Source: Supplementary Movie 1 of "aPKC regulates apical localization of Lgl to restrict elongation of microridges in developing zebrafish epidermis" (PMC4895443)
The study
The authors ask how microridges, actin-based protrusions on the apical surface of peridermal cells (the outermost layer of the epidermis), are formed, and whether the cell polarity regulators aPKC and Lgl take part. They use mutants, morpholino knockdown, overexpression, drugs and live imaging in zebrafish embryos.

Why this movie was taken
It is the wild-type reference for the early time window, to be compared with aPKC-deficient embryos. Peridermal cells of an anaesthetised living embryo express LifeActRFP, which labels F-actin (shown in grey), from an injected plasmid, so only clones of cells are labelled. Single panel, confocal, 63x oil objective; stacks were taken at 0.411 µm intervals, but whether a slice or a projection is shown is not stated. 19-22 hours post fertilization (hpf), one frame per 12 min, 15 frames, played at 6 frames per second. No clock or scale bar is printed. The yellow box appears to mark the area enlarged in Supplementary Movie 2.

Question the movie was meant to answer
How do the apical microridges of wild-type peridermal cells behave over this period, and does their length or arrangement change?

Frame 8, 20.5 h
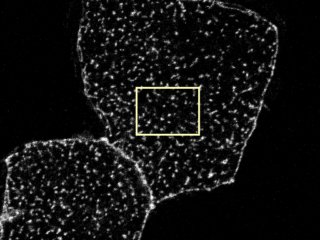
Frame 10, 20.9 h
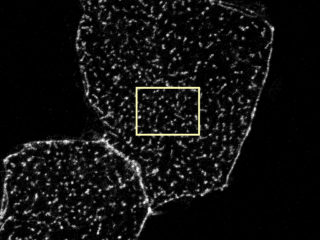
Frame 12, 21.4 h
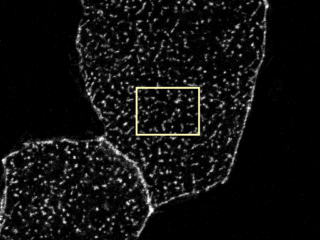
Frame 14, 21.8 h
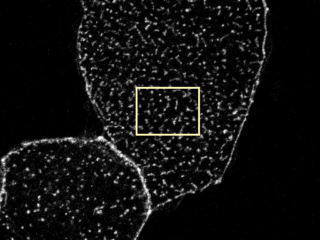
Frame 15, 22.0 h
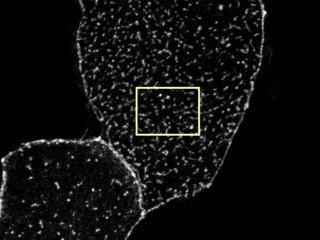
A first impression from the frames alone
One periderm cell dismantles its apical protrusions while its neighbour keeps a dense array. Seen: the smaller cell's dots thin from about 21 h and are mostly gone at 22.0 h. Survivors stay sharp, a diffuse haze is left, the border bands are intact, and the adjacent cell is unchanged. Established (cited in the notes): microridges shrink to foci just before cytokinesis in later zebrafish periderm. Inference: the same programme may already act on immature pegs at 22 hpf, so the switch would be cell-autonomous and would not need mature ridges. It also means a wild-type reference for protrusion length must exclude cells near division. No furrow or nucleus is seen here.

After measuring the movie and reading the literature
Skin cell briefly sheds its surface actin dots
In a 22-hour zebrafish embryo, one surface skin cell loses about two thirds of its actin-rich surface dots and has them back in the next frame, about 12 minutes later, while its neighbour is unchanged; the neighbour does much the same hours later as it divides, so this is probably the already described clearing of the surface before cell division, although this cell's own division was not seen.

What could not be shown comes first: no furrow, nucleus or z-stack is available for the small cell, so its division is inferred, from one event.

The observation itself is real. Near the end of Movie 1 the smaller of two periderm cells loses most of its apical actin dots while the other keeps them. Density falls from 18-21 dots per 1000 px to 13.4 at frame 13, 9.4 at frame 14 and 6.4 at frame 15; the neighbour stays at 13-17, at all three thresholds tried. Borders and surviving dots stay sharp. The haze is less telling than it looks: it rises at the last step, but earlier frames were as high.

Movie 13 begins with the very frame that ends Movie 1 (local correlation above 0.999), although captioned 23 rather than 22 hpf. One frame later, about 12 min, the small cell is back to 17.7. It did not lastingly dismantle its protrusions; it cleared and rebuilt them.

The same movie gives a positive control. Hours later the large cell falls from 12.4 to 7.1, and two frames after its minimum it is divided by a bright furrow, with its dots back. Of 11 cells counted in six movies, only these two show a deep loss and full rebound; a sparse lgl1-morphant cell shows a partial dip. One of the two is seen to divide. I infer that the other was entering mitosis too, at about 0.80.

Several measurements do not favour this. The small cell's visible outline barely changed as dots returned, it recovered in one frame rather than two, and it thinned slowly for longer beforehand. Its furrow may lie outside the field, since the large cell's outline also changed little away from its furrow (168 to 155 px). A non-mitotic pulse stays possible, at 0.12.

The paper does not mention division in the passages read; Figures 1 and 4 and the supplement do not show it. The biology is known: Lam et al. (PMC4309568) described the sequence at 30 hpf in 6 cells, and PMC7535935 filmed reassembly at 24 hpf. What is left is that cells still bearing pegs do it too: one proven case and one probable, in one embryo.

A caution for readers of the paper: the wild-type box of Movie 13 lies in the cell that divides, and longer ridges are commoner in it afterwards (about 24% against 9%), not in its neighbour (about 4%). This is one cell, and the box itself is too noisy to confirm it.

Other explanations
(a) Non-mitotic pulse of apical actin loss, or an aborted division, about 0.12. For: no furrow, little outline change, faster recovery than in the proven division. Against: steep fall matches the neighbour's; no deep pulse with full rebound in the 9 other cells, though one sparse morphant cell has a partial dip. Movies cover few cell-hours, so a rare pulse is not excluded.
(b) Focus or z-shift of the small cell only, about 0.06. For: slice or projection is not stated; no stack is available. Against: border, neighbour and surviving dots stay sharp; progressive over several frames.
(c) Bleaching, phototoxicity or display scaling, about 0.01: neighbour unchanged, dots back in the next frame.
(d) Dying or extruding cell, under 0.01: density restored and kept for about 7 h of Movie 13.

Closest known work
Nearest: PMC4309568 (Lam et al. 2015; opened by keyword passages). Microridges are reduced to sparse actin foci before cytokinesis, with near-homogeneous signal right before the furrow; they return as dots during furrowing and lengthen afterwards; neighbours keep theirs. 30 hpf, 6 cells from 3 larvae, GFP-UtrCH. Same: sequence, quick return, unaffected neighbours. Left as new: cells still at the peg and short-rod stage, LifeAct; one proven division (about 28 hpf by caption) and one probable at about 22 hpf, in one embryo.
PMC7535935 (2020 keratin/plakin eLife paper; opened by keyword passages): states that microridges dissolve just before periderm division, citing Lam, and films reassembly from pegs at the end of cytokinesis at 24 hpf. Differs: no loss at 22 hpf shown in the passages read.
PMC6704121 (opened): only a reference title matched.
PMC10238495 and PMC12839969: abstracts only; the latter reports loss of apical villous protrusions in metaphase in Drosophila syncytial embryos.

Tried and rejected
Rejected: drift, bleaching, display scaling, repeated frames, detector threshold. Focus could only be judged indirectly. Furrow, midbody and outline change in the small cell: looked for, not found. Rise in haze as an independent sign of mitosis: not reliable, because earlier frames are as high and the large cell's upper region shows none. The automatic dip test misses the small cell within either file, since its minimum falls at the file's edge (1.09 in Movie 1, 0.91 in Movie 13); its ratio comes from joining the two. Movie 13 as an independent embryo: rejected, same recording. Ridge length inside the Movie 13 box: too noisy.

